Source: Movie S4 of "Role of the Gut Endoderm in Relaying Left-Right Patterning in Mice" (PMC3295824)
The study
The authors examine mouse embryos lacking the transcription factor Sox17, already known to have gut endoderm defects and gross features seen in left-right mutants, such as failure to turn. They ask whether, and at which step, left-right patterning is affected.

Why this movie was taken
To test fluid movement at the node, the midline organ whose rotating cilia drive flow. Live early somite stage embryos (about E8.25) lay ventral side up in 1% agarose under culture medium, and fluorescent latex beads (0.5 µm, bright spots) were placed over the node. Left panel: wild type (WT). Right panel: Sox17-/-. Crosses give anterior, posterior, left and right; the right panel's axes are tilted. A first sequence shows the beads alone; a second adds coloured lines, the bead paths from manual tracking in ImageJ. Colours only separate beads. Frame interval and scale are not given; the authors say the system did not allow bead speeds to be compared.

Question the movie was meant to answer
How do beads move over the node in wild-type and Sox17 mutant embryos, and is there any consistent direction?

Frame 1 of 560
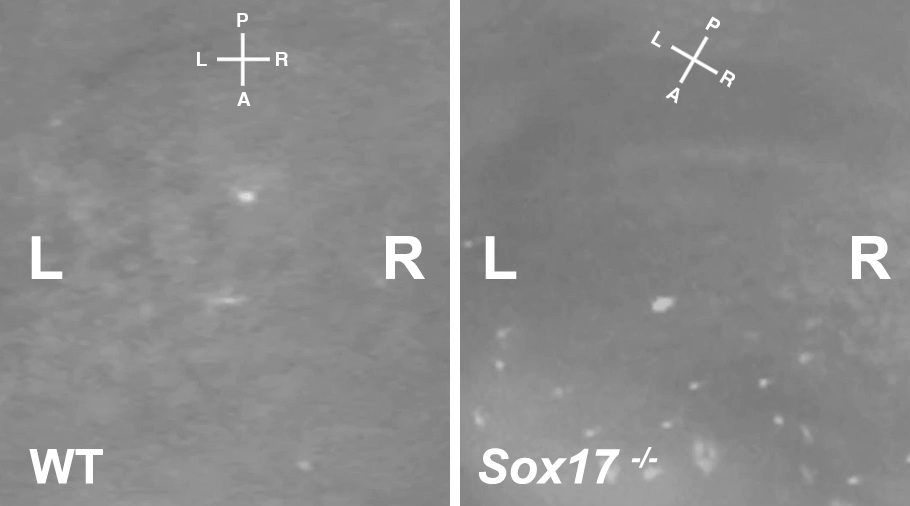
The node is a shallow ventral pit at the midline, and its floor cells each normally carry one motile cilium. From work in other mouse embryos, these cilia rotate about a posteriorly tilted axis: they sweep leftward away from the surface and return rightward close to it, where drag from the cell surface weakens the stroke. The net result is leftward flow. Cells at the node's edge, with mostly immotile cilia, sense this flow through Pkd2. Cerl2, a Nodal antagonist, then falls on the left, and Nodal signalling reaches the left lateral plate mesoderm.

Sox17 acts in the endoderm, which adjoins the node, so its loss could disturb the node and its flow or a later step, such as signal transfer to the mesoderm. The beads test the flow step directly, since the cilia themselves are not resolved.

At this moment both nodes carry beads in the overlying fluid. One wild-type bead is smeared along the left-right axis, probably because it moved during the exposure, though a single frame cannot give its direction. The mutant has many more beads, mostly toward the anterior, plus a larger body that is probably a clump; this likely reflects loading. Neither embryo yet reveals whether flow is directional.

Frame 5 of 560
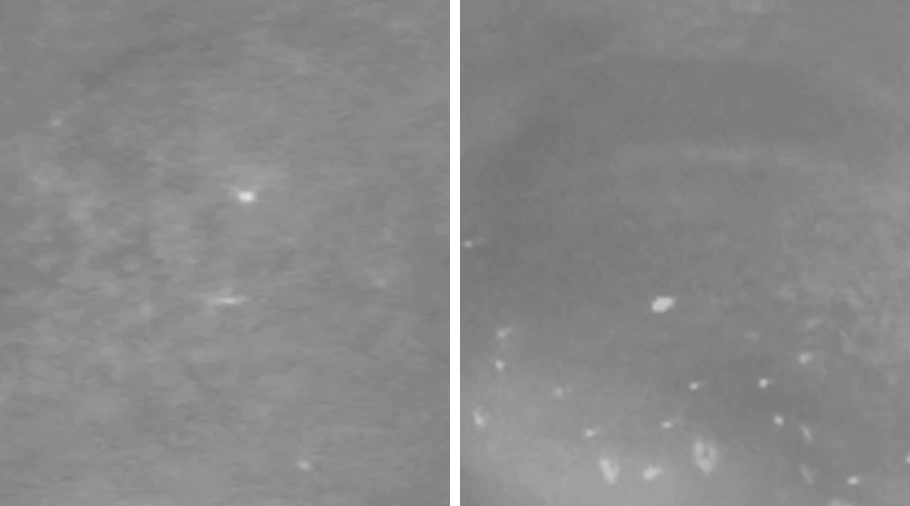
Neither embryo shows any fluid movement over this interval, but this cannot be read as a failure of nodal flow. Free 0.5 µm beads should jitter by Brownian motion even over a node with paralysed cilia, yet every bead in both embryos keeps its exact position and shape, and the wild-type bead smeared along the left-right axis keeps the same smear. The likeliest explanation is that one image was held while the labels were displayed, so the cilia have not yet been tested in either genotype.

With the labels gone, the Sox17 mutant proves to have several larger bright bodies at the anterior, not the single one I noted earlier. These are probably bead clumps or beads stuck to the tissue; if they are attached to cells, they would make poor flow tracers, and the smaller beads will be the ones to follow.

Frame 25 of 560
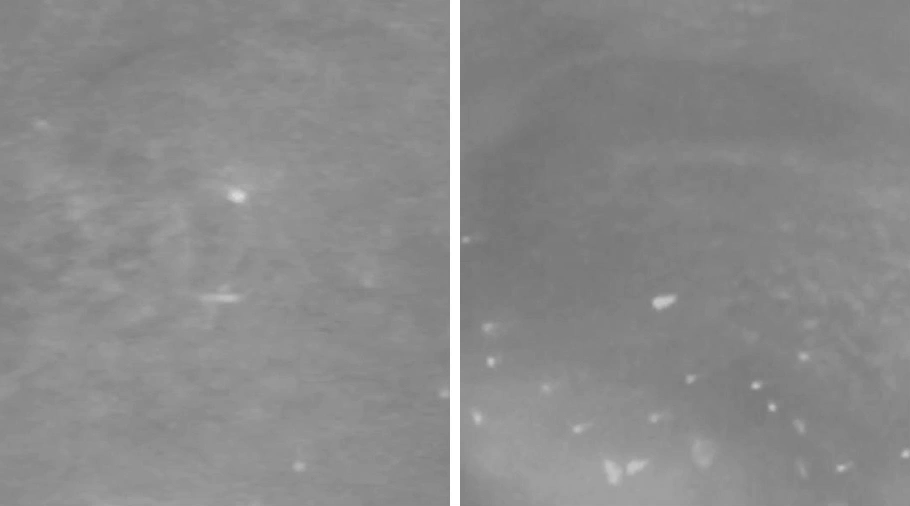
Fluid is now moving in both embryos, and over this short stretch it goes toward the embryo's left in each, as cilia-driven nodal flow would. In the wild type, three separate beads drift leftward and another enters from the right. In the Sox17 mutant, most small beads shift together, and read against that panel's axes, which are tilted by about 30°, they run almost straight left; one or two on the right also gain posteriorly. Brownian motion would scatter beads rather than give them a shared heading. Stage drift is also too small to explain this, because the tissue fold and the largest isolated body barely move; bulk drift of the medium is not excluded. So far, then, mutant cilia appear able to drive directional flow.

I earlier read the smeared wild-type bead as moving during the exposure, but it barely advances and keeps its smear, so it is probably tethered, perhaps swept back and forth by a cilium, or elongated debris.

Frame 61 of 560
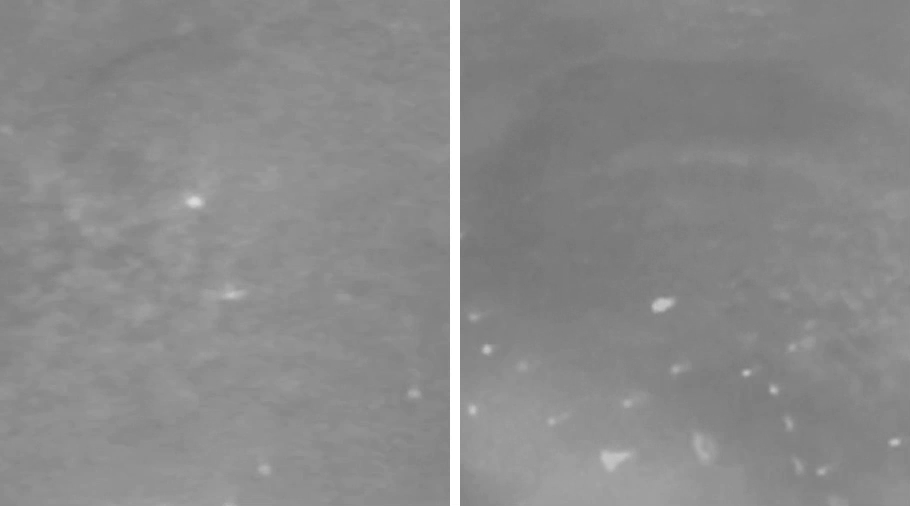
Leftward flow is now sustained in both embryos, which suggests that cilia in the Sox17 mutant still push fluid toward the embryo's left. In the wild type, four free beads at different places over and around the node advance steadily leftward by similar distances, while the tissue ridge beside them stays put, so stage drift does not carry them. The smeared bead even edges slightly right as its smear lengthens and shortens. It may be held near the surface and rocked by a cilium.

In the mutant, most small beads move almost directly left past the nearly stationary isolated body. Their paths vary more: one bead on the right goes mainly posteriorly and another runs left with an anterior component, perhaps because they ride at different depths or near the pit's edge. The paired anterior bodies close up, the right one moving left onto its neighbour, so at least that one is not firmly attached, as I had allowed. Slow bulk drift of the medium remains possible, and bead speeds cannot be compared between genotypes.

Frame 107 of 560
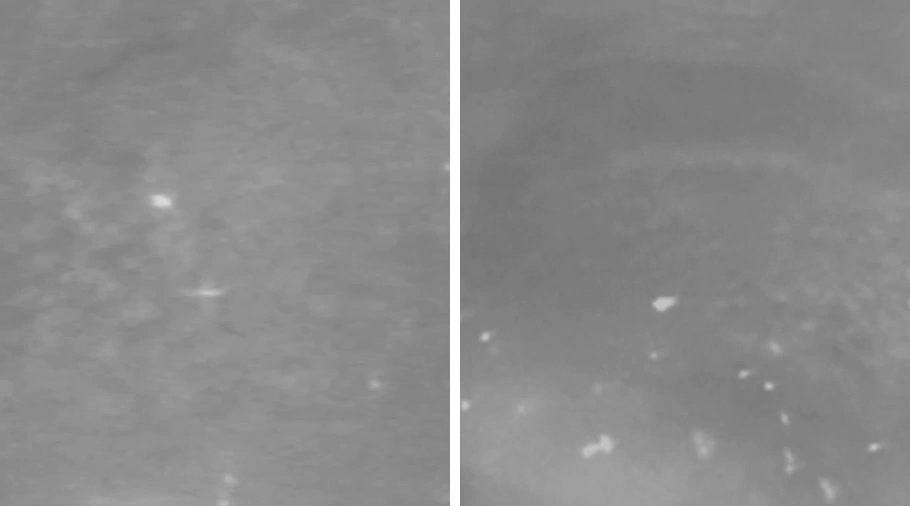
Cilia-driven leftward flow continues in both embryos. In the wild type, the bead I called tethered now travels left relative to the nearly stationary tissue, so it is not anchored. This bead covers roughly two-thirds of the distance of the other clear beads and keeps its left-right smear. It may ride low, among the cilia, where each rotation sweeps it to and fro and the weaker return stroke leaves a small net leftward gain.

In the Sox17 mutant, several beads toward the middle and left move almost straight left, and the anterior clump travels the same way while changing outline, suggesting it is suspended and tumbling. Several beads nearby, in a row on the embryo's right, barely move, as does the isolated body. Such unevenness probably reflects adhesion, depth or position relative to the pit, rather than reversed flow: no clear rightward stream appears.

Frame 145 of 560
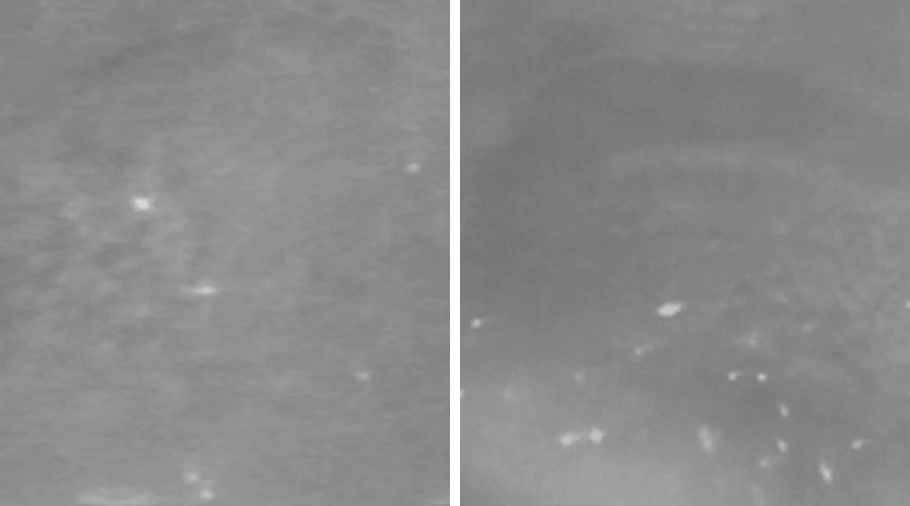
Cilia-driven flow persists leftward in both embryos but is uneven within each. In the wild type, beads on the right, on the left and anteriorly all advance left, those at the right edge and anteriorly covering about twice the distance of some others. The anterior bead passes a partner at the anterior margin that briefly doubles back before following it left, so close neighbours feel different flow. The smeared bead has nearly stopped, so its advance is intermittent, as expected if it sits low among the cilia and repeatedly snags.

In the Sox17 mutant, most small beads still move left, those toward the middle and posteriorly almost along the axis, and much of the row that seemed slow now joins in, some of it diagonally, left and posteriorly. One close pair there separates as its anterior member travels left. The anterior clump also moves left while its two lobes draw apart.

The isolated body instead creeps slightly right, although the surrounding tissue is creeping slowly left and anteriorly. It therefore does not ride with the tissue: it may be caught on something else or lie in a weak return current. The tissue creep is far smaller than the bead displacements, and neither it nor a uniform drift of the medium would readily produce opposing motions, which favours locally driven flow.

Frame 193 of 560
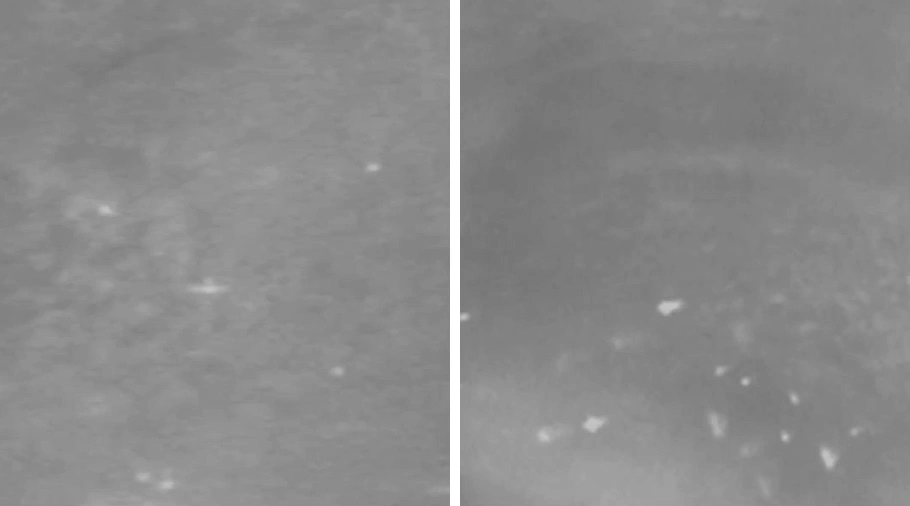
Cilia-driven flow in the wild type still carries free beads left: the right-edge, left-side and anterior beads cover similar distances, the remaining one somewhat less. The two anterior beads close up until they almost touch and then part again while travelling left, the same one staying in front, so both are suspended and carried at changing relative speeds. The smeared bead makes no net progress, only brightening and fading, which fits renewed trapping near the surface.

In the Sox17 mutant, most beads still gain leftward, but the movement is less uniform. The central, posterior and several fainter beads move almost straight left. The two lobes of the anterior "clump" have separated, one travelling left and the other diagonally, left and posteriorly. Several beads on the embryo's right, and a larger elongated body, move almost purely posteriorly. The tilted axes do not account for this divergence, which probably reflects depth, recirculation or position outside the pit. Altered flow in the mutant cannot be excluded, but there is no coherent reversal.

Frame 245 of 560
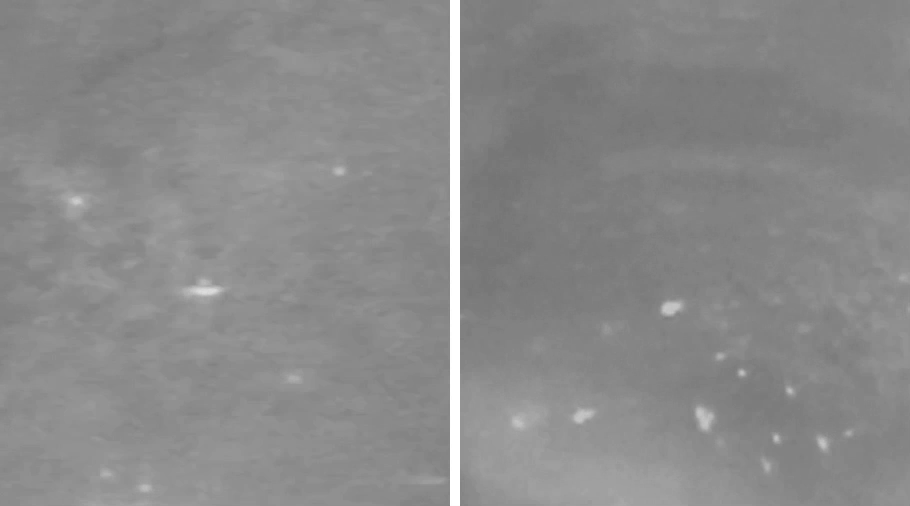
Cilia-driven flow remains leftward in the wild type: all four free beads followed earlier, plus the anterior partner bead, keep advancing left, though unevenly. The leading bead of the anterior pair covers nearly twice its partner's distance, widening their gap. The left-side bead speeds up late, drifting slightly posteriorly as it brightens and dims, probably changing depth through faster and slower fluid layers. The smeared bead only creeps left, consistent with repeated snagging near the surface.

In the Sox17 mutant, the larger elongated body, which had moved posteriorly, now turns directly left, and most right-hand beads also regain a leftward component; only one or two still go mainly posteriorly. The earlier posterior heading was therefore not fixed by position. Beads nearer the embryo's left, including faint ones, generally move farther left than those on its right, so flow probably varies with position or depth. The isolated body is virtually still while the tissue goes on creeping left and anteriorly, so it is not carried with that tissue. The mutant node therefore still appears able to drive net leftward flow.

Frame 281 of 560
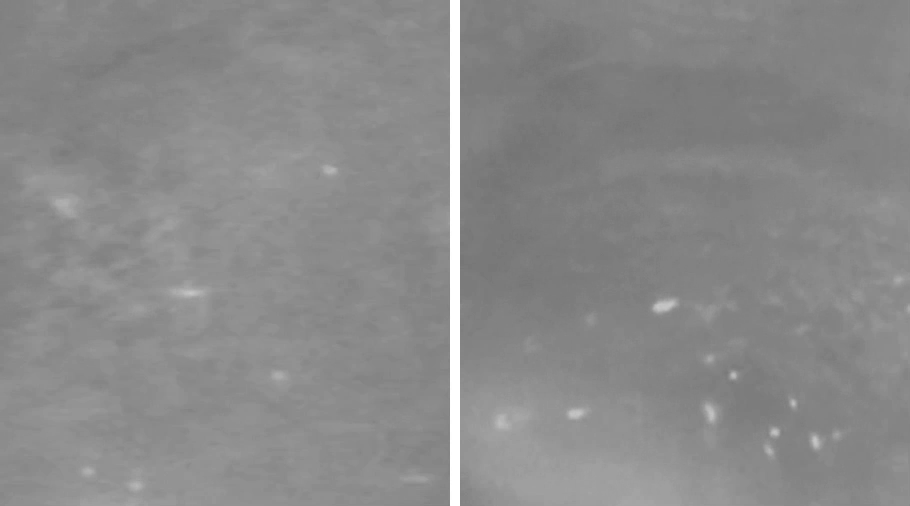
Cilia-driven flow still carries every clear wild-type bead to the embryo's left, now including the smeared bead, which advances about as far as its neighbours. It does so in short steps separated by a pause, consistent with repeated snagging and release near the ciliated surface. Other beads advance at different moments, so these are not stage jumps, though compression may exaggerate the pauses. A second bead at the anterior right edge is also drawn out along the left-right axis as it moves left, making a single piece of odd-shaped debris a less likely cause; cilia sweeping low-riding beads, or a focus-dependent optical stretch, would affect both.

In the Sox17 mutant, beads toward the embryo's left and several on its right move left, though only a short way. The elongated body again goes posteriorly while narrowing, so its leftward turn did not last; tumbling may contribute. Two nearby beads move in opposite directions, one anteriorly and toward the right, the other posteriorly, suggesting local eddies or differing depths. Net flow still appears leftward, but locally irregular.

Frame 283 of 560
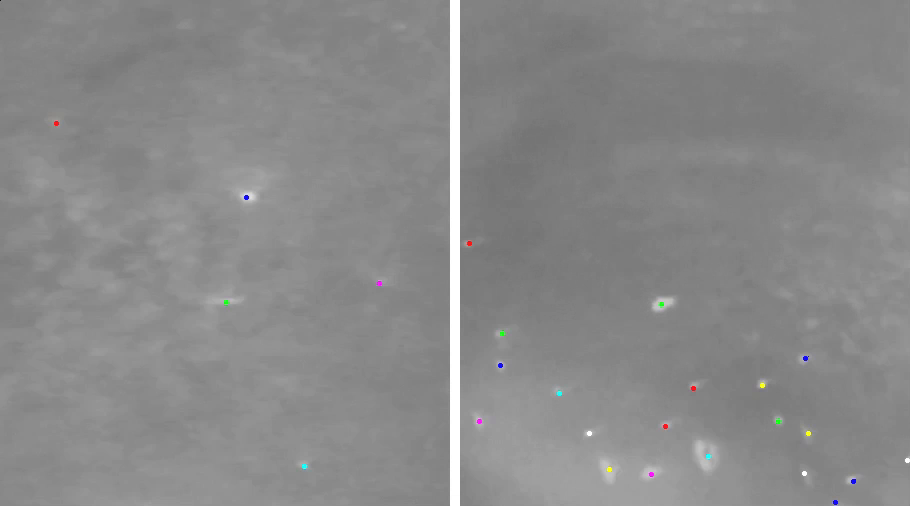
The apparent leap of every bead is not a burst of nodal flow: the movie has cut back to the start of the recording for the tracked sequence, and no bead moves in either embryo once the markers appear. Five beads are marked in the wild type and about twenty in the Sox17 mutant. The marks include large multi-lobed bodies and the isolated body, so not every path will report free fluid equally well.

Seeing start and end together is still informative. The smeared wild-type bead restarts only a short way to the embryo's right of where it finished, a small net leftward gain that fits repeated snagging low among the cilia. The mutant's tissue fold jumps back right and posteriorly, so the embryo crept left and anteriorly during the recording, but by only about a tenth of the longest bead displacements and mostly along the other axis. The isolated body is almost where it ended and did not share that creep, so it is not firmly fixed to this tissue; it was either caught on something else or lay in nearly still fluid. The wild-type tissue crept left by only a few percent of the longest bead displacements.

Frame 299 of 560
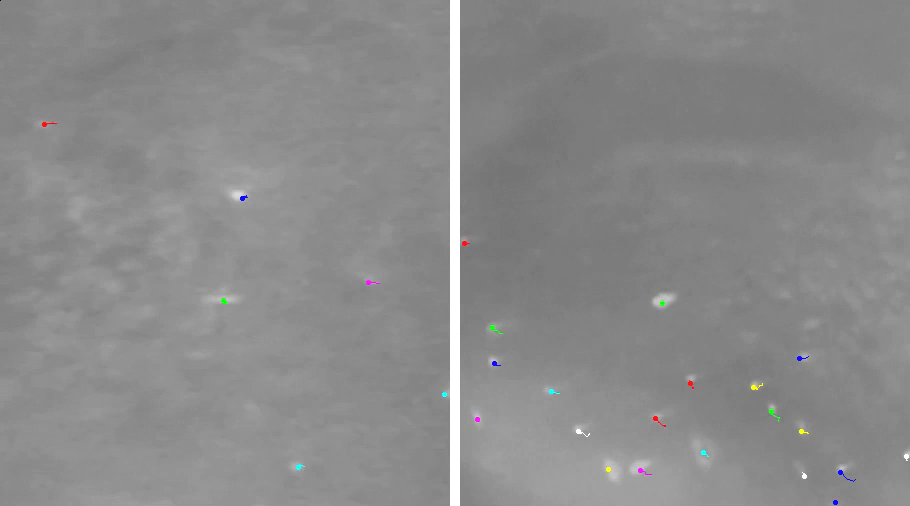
The fluid again carries beads to the embryo's left in both genotypes, but these are the same opening moments replayed, so the tracks clarify the earlier reading without adding an independent test. In the wild type, the left-side and right-side beads advance nearly straight left and a sixth tracked bead enters from the right edge. The bead posterior to the smeared one mostly jitters before shifting left at the end. The smeared bead's marks overlap in a tight cluster with almost no net gain, as expected if it snags low among rotating cilia.

In the Sox17 mutant, most tracks head almost straight left once the tilted axes are taken into account, some along curved or hooked paths, and one on the right also gains posteriorly. A few beads barely move, and one on the right shows no leftward gain, but no group runs rightward. The isolated body remains nearly still. The shared heading fits preserved ciliary flow, although bulk drift of the medium could contribute; irregular paths probably combine Brownian motion, depth differences and manual tracking error.

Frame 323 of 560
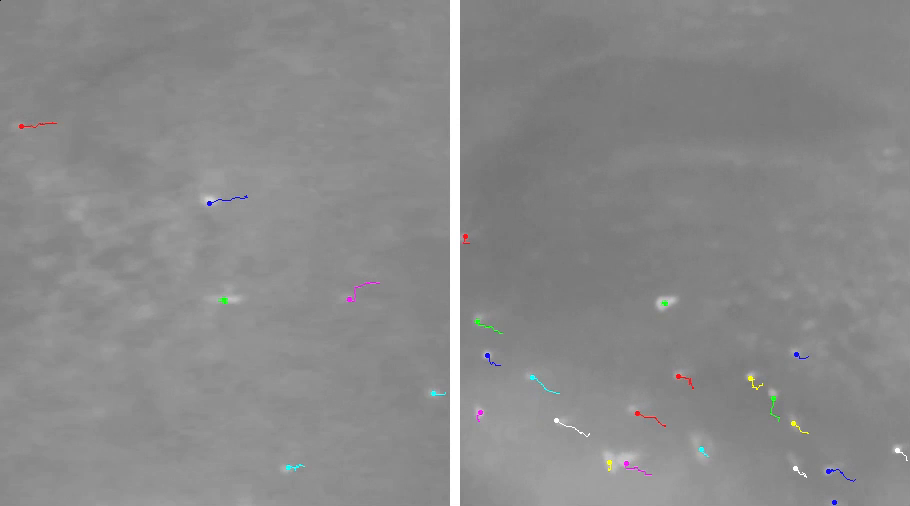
Fluid over the wild-type node keeps moving to the embryo's left, but individual beads feel that flow unevenly. The bead posterior to the smeared one, which mostly jittered before, now travels farthest, gaining most of its distance late; it probably lifted off the surface or entered a faster layer. The smeared bead beside it makes no net progress, so both local contact and depth seem to matter. The faint right-side bead's path kinks abruptly toward the anterior before resuming leftward. That could be a brief local deflection, but a bead this dim could also be mistracked.

In the Sox17 mutant, beads toward the middle and left of the group make the longest tracks, and these run nearly straight along the tilted left-right axis; one anterior body again closes on its neighbour. A bead near the left edge and one on the right move mainly posteriorly, with little leftward gain. Their divergence from the rest suggests differing depth or position, while the predominantly leftward heading still fits working nodal cilia.

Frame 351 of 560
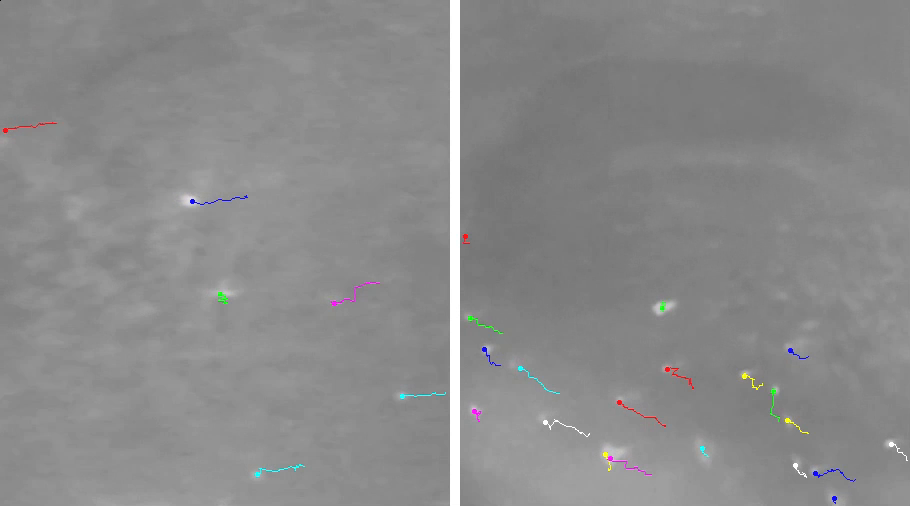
Fluid keeps carrying free wild-type beads to the embryo's left, but the right-edge and anteriormost beads cover about twice the distance of the others. The bead posterior to the smeared one surges, then almost stops, so my idea that it had settled into a faster layer needs softening; intermittent contact near the surface, or changing depth, fits better. The smeared bead's track zigzags left and right while creeping slightly posteriorly, with little net leftward gain. That suggests nearby cilia rock a loosely held bead, though manual marking of a long smear could add some of the zigzag.

In the Sox17 mutant, most tracks lengthen leftward, nearly along the embryo's own left-right axis. One central track makes a brief hook before resuming leftward, and a few beads on the right move mainly posteriorly or barely at all. The isolated body shifts only slightly. These local differences still do not amount to reversed or directionless flow, supporting preserved leftward transport in this embryo.

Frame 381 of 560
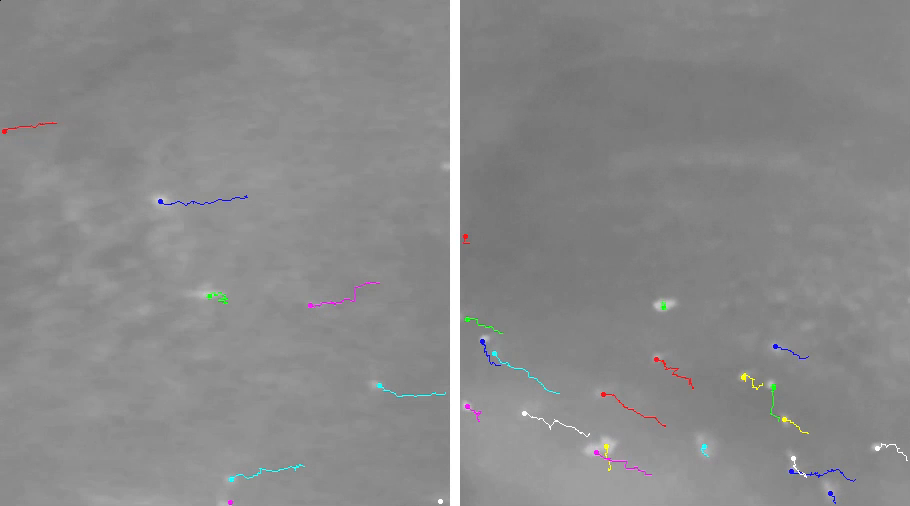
Ciliary flow still carries every clearly mobile wild-type bead to the embryo's left, now more evenly: the anteriormost, right-edge and faint right-side beads cover similar distances. The bead posterior to the smeared one has resumed a steady advance and travels farthest, so its earlier halt was temporary, as intermittent surface contact or a change in depth would produce. The smeared bead creeps left by about a third of that, mostly late, while its smear brightens and stretches leftward. That fits a bead partly freed from the ciliated surface. The right-edge bead veers posteriorly as the anteriormost drifts slightly anteriorly, so the fluid does not move as one sheet.

In the Sox17 mutant, several central beads and one on the anterior right lengthen their tracks leftward, the central ones almost exactly along the axis and the right-hand one with an anterior component. Farther posterior on the right, one bead edges left toward a neighbour that makes only a small, mainly posterior shift, and the anterior pair separates again. Such differences between neighbours are hard to explain by uniform drift alone, though drift may contribute. Leftward transport persists, without a reversed stream.

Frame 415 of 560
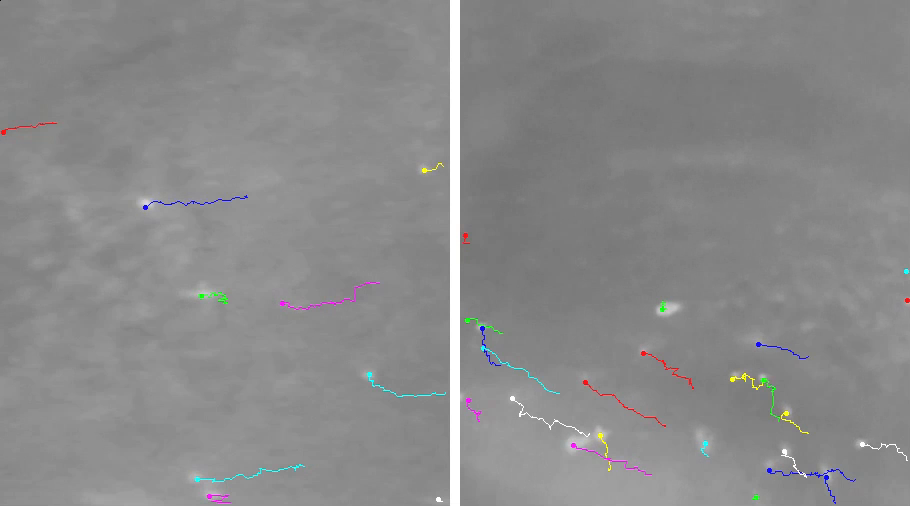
Ciliary flow keeps most free wild-type beads moving to the embryo's left, and a new one enters from the right edge and joins them. The anteriormost tracked bead now travels farthest, passing its more anterior partner, which doubles back briefly before heading left; the faint right-side bead covers somewhat less. The bead posterior to the smeared one covers under half the leader's distance, so its rapid advance was temporary again. The right-edge bead bends posteriorly, moving as far that way as left. The smeared bead only creeps. Local swirling or changing depth could cause these deviations.

In the Sox17 mutant, several central and right-hand beads lengthen their tracks almost straight left, though one on the right gains as much posteriorly. Two neighbours on the right swap behaviour: the one that had moved mainly posteriorly now gains leftward, while the one approaching it stalls and edges posteriorly. Heading is therefore not fixed by position alone; depth or brief adhesion probably matters. Newly marked beads at the right edge have barely moved, so they do not yet test flow there.

